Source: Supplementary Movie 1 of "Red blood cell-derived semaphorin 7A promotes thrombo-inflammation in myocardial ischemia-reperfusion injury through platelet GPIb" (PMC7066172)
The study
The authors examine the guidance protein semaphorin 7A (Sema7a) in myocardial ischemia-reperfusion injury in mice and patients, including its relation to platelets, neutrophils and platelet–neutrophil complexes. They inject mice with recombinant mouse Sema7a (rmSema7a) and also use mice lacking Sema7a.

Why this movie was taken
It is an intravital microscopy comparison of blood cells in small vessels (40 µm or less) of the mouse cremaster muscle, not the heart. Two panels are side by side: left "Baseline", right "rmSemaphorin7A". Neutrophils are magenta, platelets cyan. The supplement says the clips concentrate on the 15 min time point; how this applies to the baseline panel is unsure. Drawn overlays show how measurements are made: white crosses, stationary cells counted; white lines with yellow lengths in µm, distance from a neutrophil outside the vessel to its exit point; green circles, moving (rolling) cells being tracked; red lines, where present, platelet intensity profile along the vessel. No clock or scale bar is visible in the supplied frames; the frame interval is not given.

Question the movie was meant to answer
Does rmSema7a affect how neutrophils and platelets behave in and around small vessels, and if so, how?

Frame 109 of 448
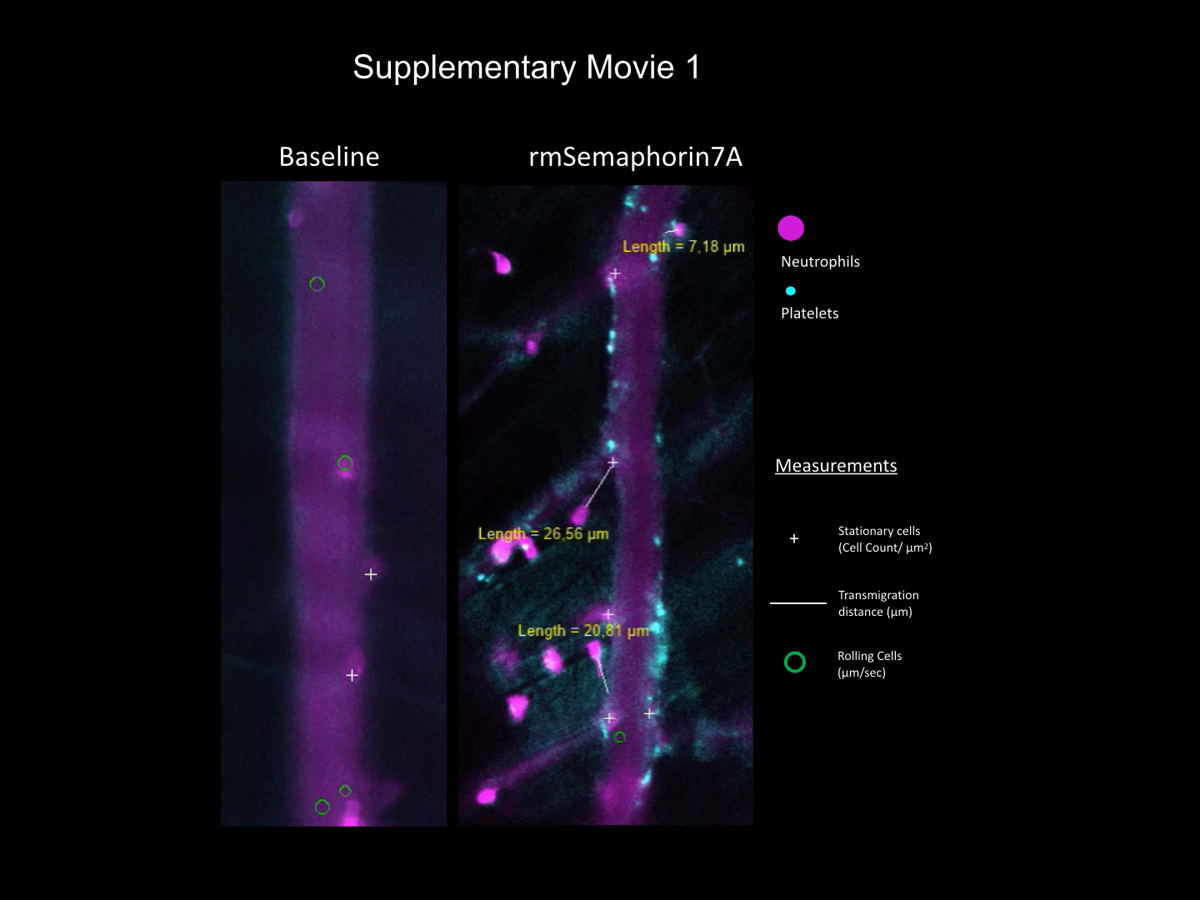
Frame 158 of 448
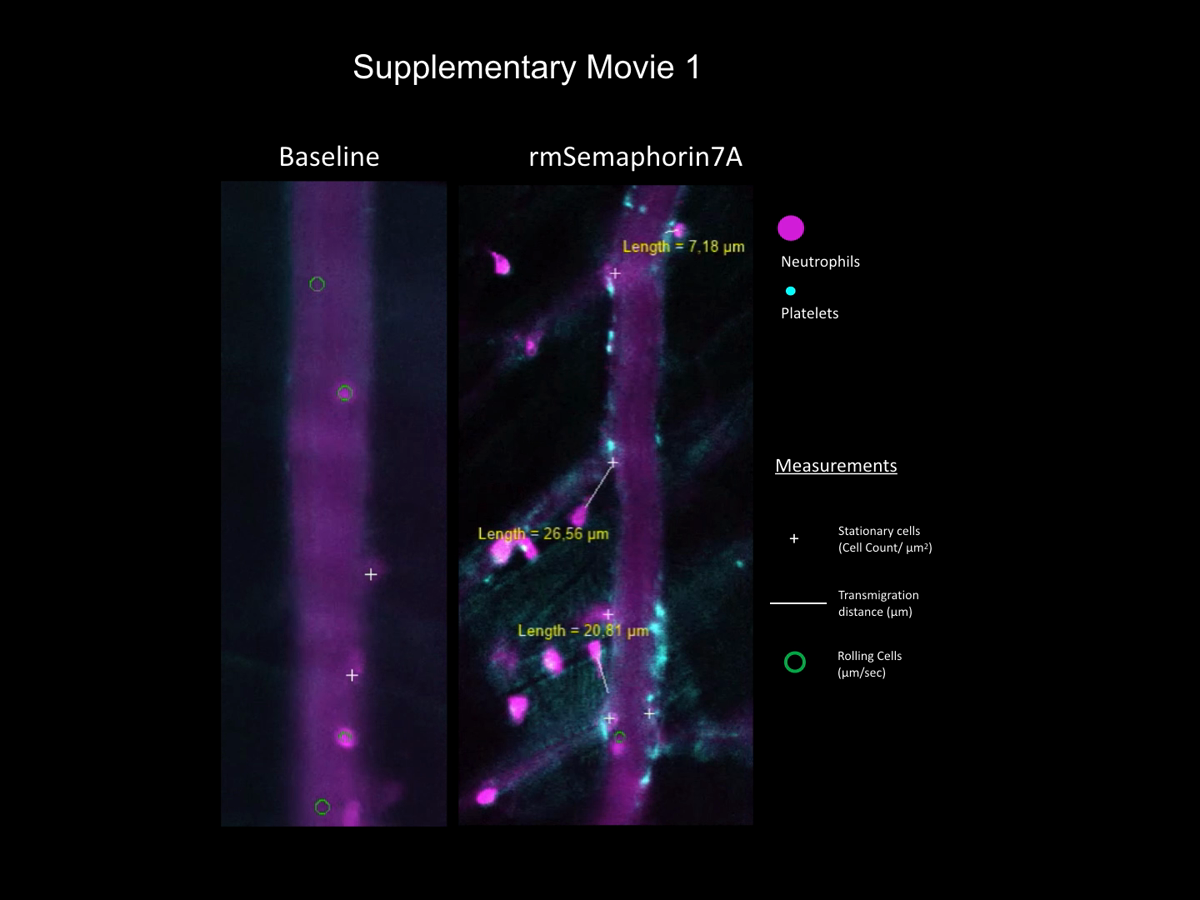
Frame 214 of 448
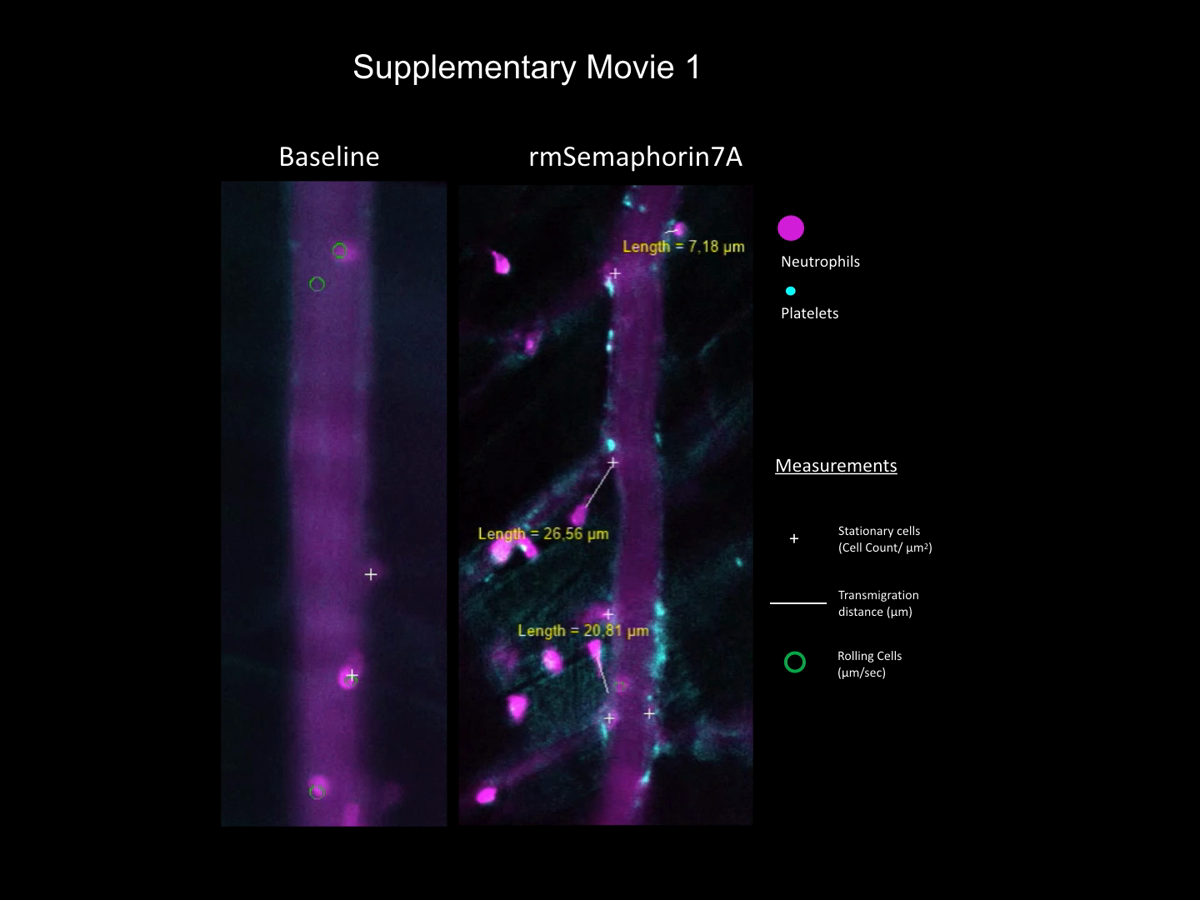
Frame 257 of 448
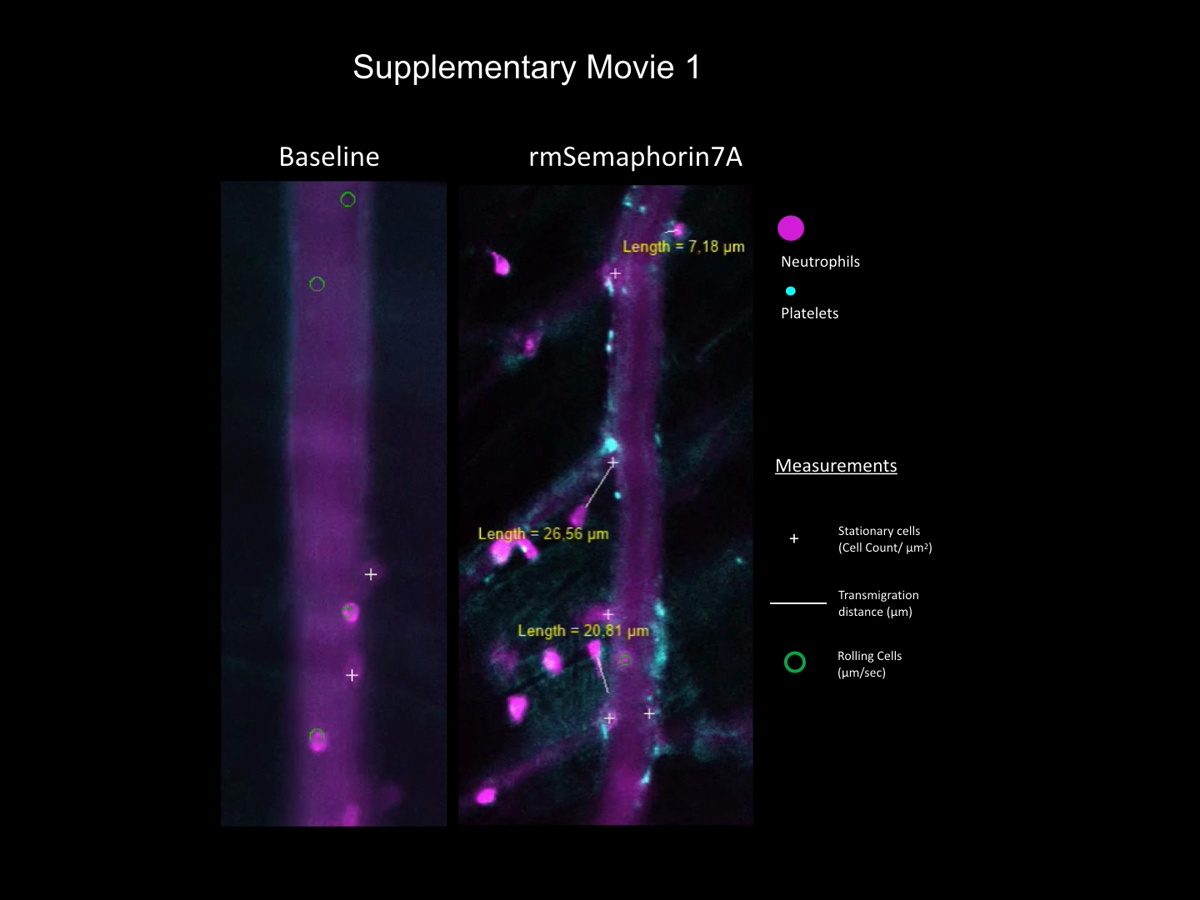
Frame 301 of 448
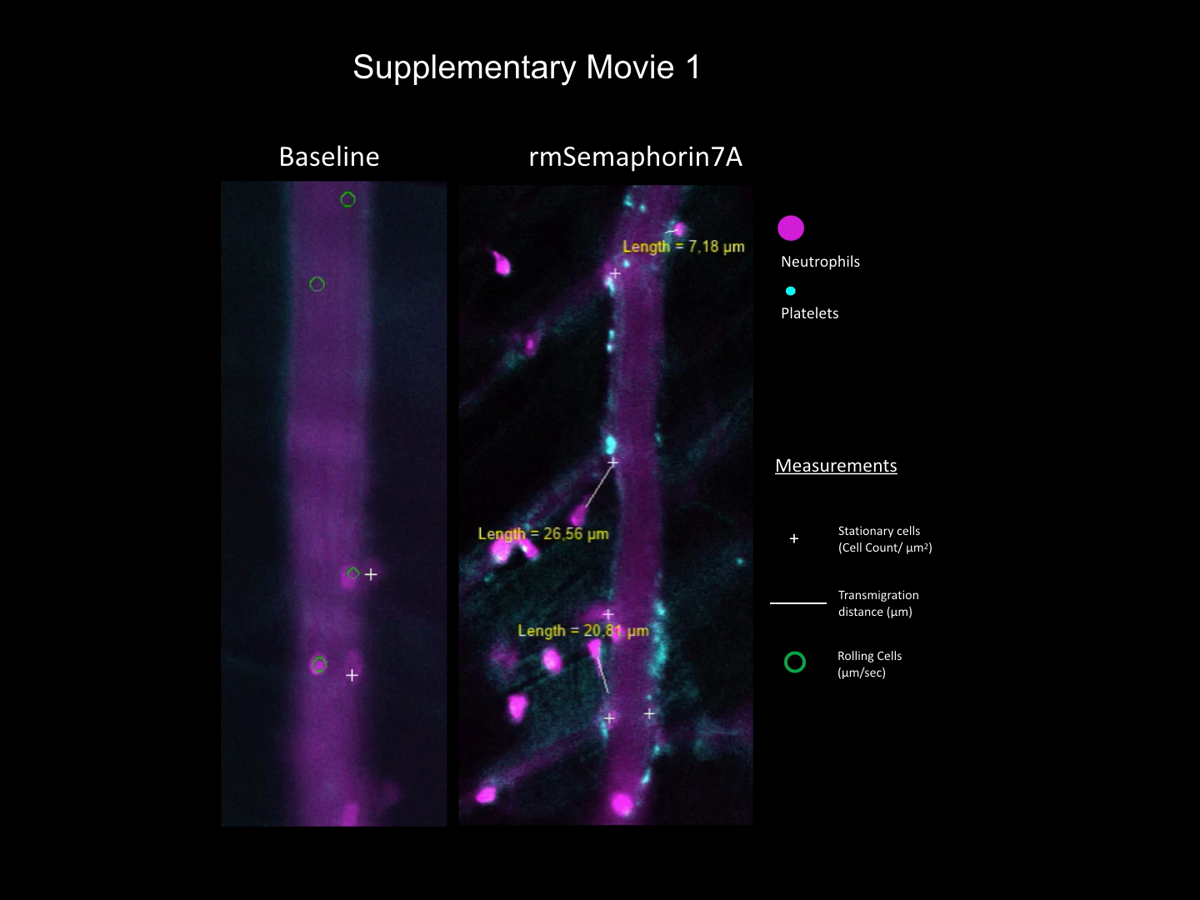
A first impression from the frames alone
Two successive neutrophils slow at nearly the same place on the wall, at different times and in different lanes. Seen in frames: the neutrophil that enters near frame 138 slows over about frames 155-189. The next one, rolling in a different lane, slows over about frames 235-265. My rough readings put both slow stretches within about one cell diameter of each other along the vessel, each at roughly 0.4-0.5 of the cell's speed before and after, and both cells then speed up. A vessel-wide drop in flow is a poor explanation: the leading tracked cell speeds up around frames 172-198, and the cell ahead keeps its pace during the second slowdown. The summary attributed the later slowdown to bonds loading and releasing within one cell. Inference: the endothelium or local flow has a fixed feature here, such as a selectin-rich patch, a raised endothelial nucleus or lower shear downstream of the probable side branch at the entry end.

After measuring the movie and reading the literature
Four rolling cells slow at one spot
In one small muscle vein before treatment, four of the five objects that could be followed through one short stretch of wall (two bright neutrophils, a dim cell and an unlabelled dark cell) slowed there at different times and then sped up, which hints at a local feature of the wall or near-wall flow, although the cause was not tested.

Neutrophils roll along venules in fits and starts. Did two baseline rollers slow at one place because of the wall, or by chance? The cause cannot be tested here: there is one vessel, no wall label, no near-wall flow measurement and no second movie. Across bright rollers in general, speed does not follow place.

The observation itself holds. The clip is continuous to frame 301 and then frozen, with regular cadence and almost no drift. Cell C falls to 0.75 px per frame over y 741-716 in frames 155-189, then reaches about 1.8. Cell D, further left, falls to 0.49 over y 752-736 in frames 235-265, then reaches 2.5. The stretches are about 16 px apart, less than a cell diameter. Cells ahead do not slow with them, so a vessel-wide drop in flow is unlikely.

Two cells cannot separate place from chance, so I looked for fainter crossers. F, a dim ring-like cell in D's lane, is slowest over y 753-742; G, a dark cell in C's lane, is slowest over y 739-719. Both then speed up, and both passed before C. G is probably an unlabelled leukocyte (inference). A fifth object, small spot H, shows no clear recovery and has no upstream track. The count is therefore 4 of 5 followed in the zone.

Sliding each speed profile along its own track gives, for F and G alone, p=0.014 in lane-matched windows and 0.026 in the common window on clean tracks; the first tracks gave 0.012 and 0.063. Swapping lanes gives about 0.35. Single-cell tests are mostly weak. With all four cells p is 0.003-0.006, but C and D chose the window. C is also as slow at two other places, and F slows again further on.

I favour a fixed local feature at about 60%, with chance overlap at about 33%. Vessel width is flat across the zone, which argues against widening. A sticky patch, a raised endothelial cell and altered flow below the probable side branch all remain open.

The source paper averages tracks into a path speed and says nothing about position. Local shear differences near junctions and preferred endothelial exit sites are already described, so this is one new case of a known kind. A decisive test would plot speed against place for many rollers in the unprocessed recording, predicting dips at y 752-736 and 741-716 by lane, with P-selectin and junction labels and bead velocimetry.

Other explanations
1. Chance overlap of ordinary stop-start rolling within each cell (about 33%). For: all rollers fluctuate several-fold and whole-track place correlations are weak; C is also slow elsewhere; H does not recover. Against: two further cells slow in the zone set by C and D (p=0.014-0.063 depending on tracks and window).
2. Vessel-wide flow change (under 5% for this site). For: A0 and B speeds covary in time (r=0.58, p=0.008, one of several pairs tested). Against: cells ahead run at 1.4-3.1 px/frame during the C and D dips.
3. Decoding, splice, drift or ring artefact (under 3%): regular cadence, drift 0.3 px or less, rings filled.
4. Ghost from background subtraction: these occur (dark spot at y 745, frames 280-295), but G moves and persists with a background that excludes C's passage.
5. Wider lumen: width flat at 65-67 px over y 755-710 against 69-77 px at y 770-785, so no widening at the zone.

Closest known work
Nearest opened: PMC6503071 (passages), simulated microvascular networks where wall shear varies in space near bifurcations and convergences; it cites Kim and Sarelius 2003 for in vivo shear gradients near vessel convergences. Same: fixed local flow features are expected. Differs: no rolling-cell speeds in the passages read.
PMC8437435 (passages): endothelial junctional protrusions as hotspots for neutrophil exit. Same: successive leukocytes prefer fixed sites. Differs: crawling and exit, not rolling.
PMC4396399 (passages): P-selectin-dependent rolling in cremaster venules; no spatial map of slowing in the passages read.
PMC5349612 (abstract only): mapping of adhesion on the rolling cell's own surface; relevant to the within-cell rival.
Recalled, not checked: Kim and Sarelius, and Damiano, on P-selectin distribution, shear and velocity variation of rollers.
Left as new: only this instance, four cells sharing a slow zone of one to two cell diameters, including one unlabelled cell.

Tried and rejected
A general rule that speed dips are fixed in place: rejected, as place correlations are weak or negative for the bright rollers. A first tracker confused C with an adherent cell at the lower edge and was replaced. G2 blends with F and was dropped. H, a small bright spot near x 350, cannot be followed upstream; its automatic track fails before about frame 237, and from there it moves at 0.7-0.8 px/frame over y 711-688 with no clear speed-up; by eye it is at y 735 in frame 206 and 716 in frame 236. It neither supports nor refutes the site firmly and is counted against the four. E reaches only about y 750 by the freeze. B and C both slow near y 580-570 in one lane beside the upper stationary mark, but C's track ends there. The right panel is a different vessel and was not used as a test.

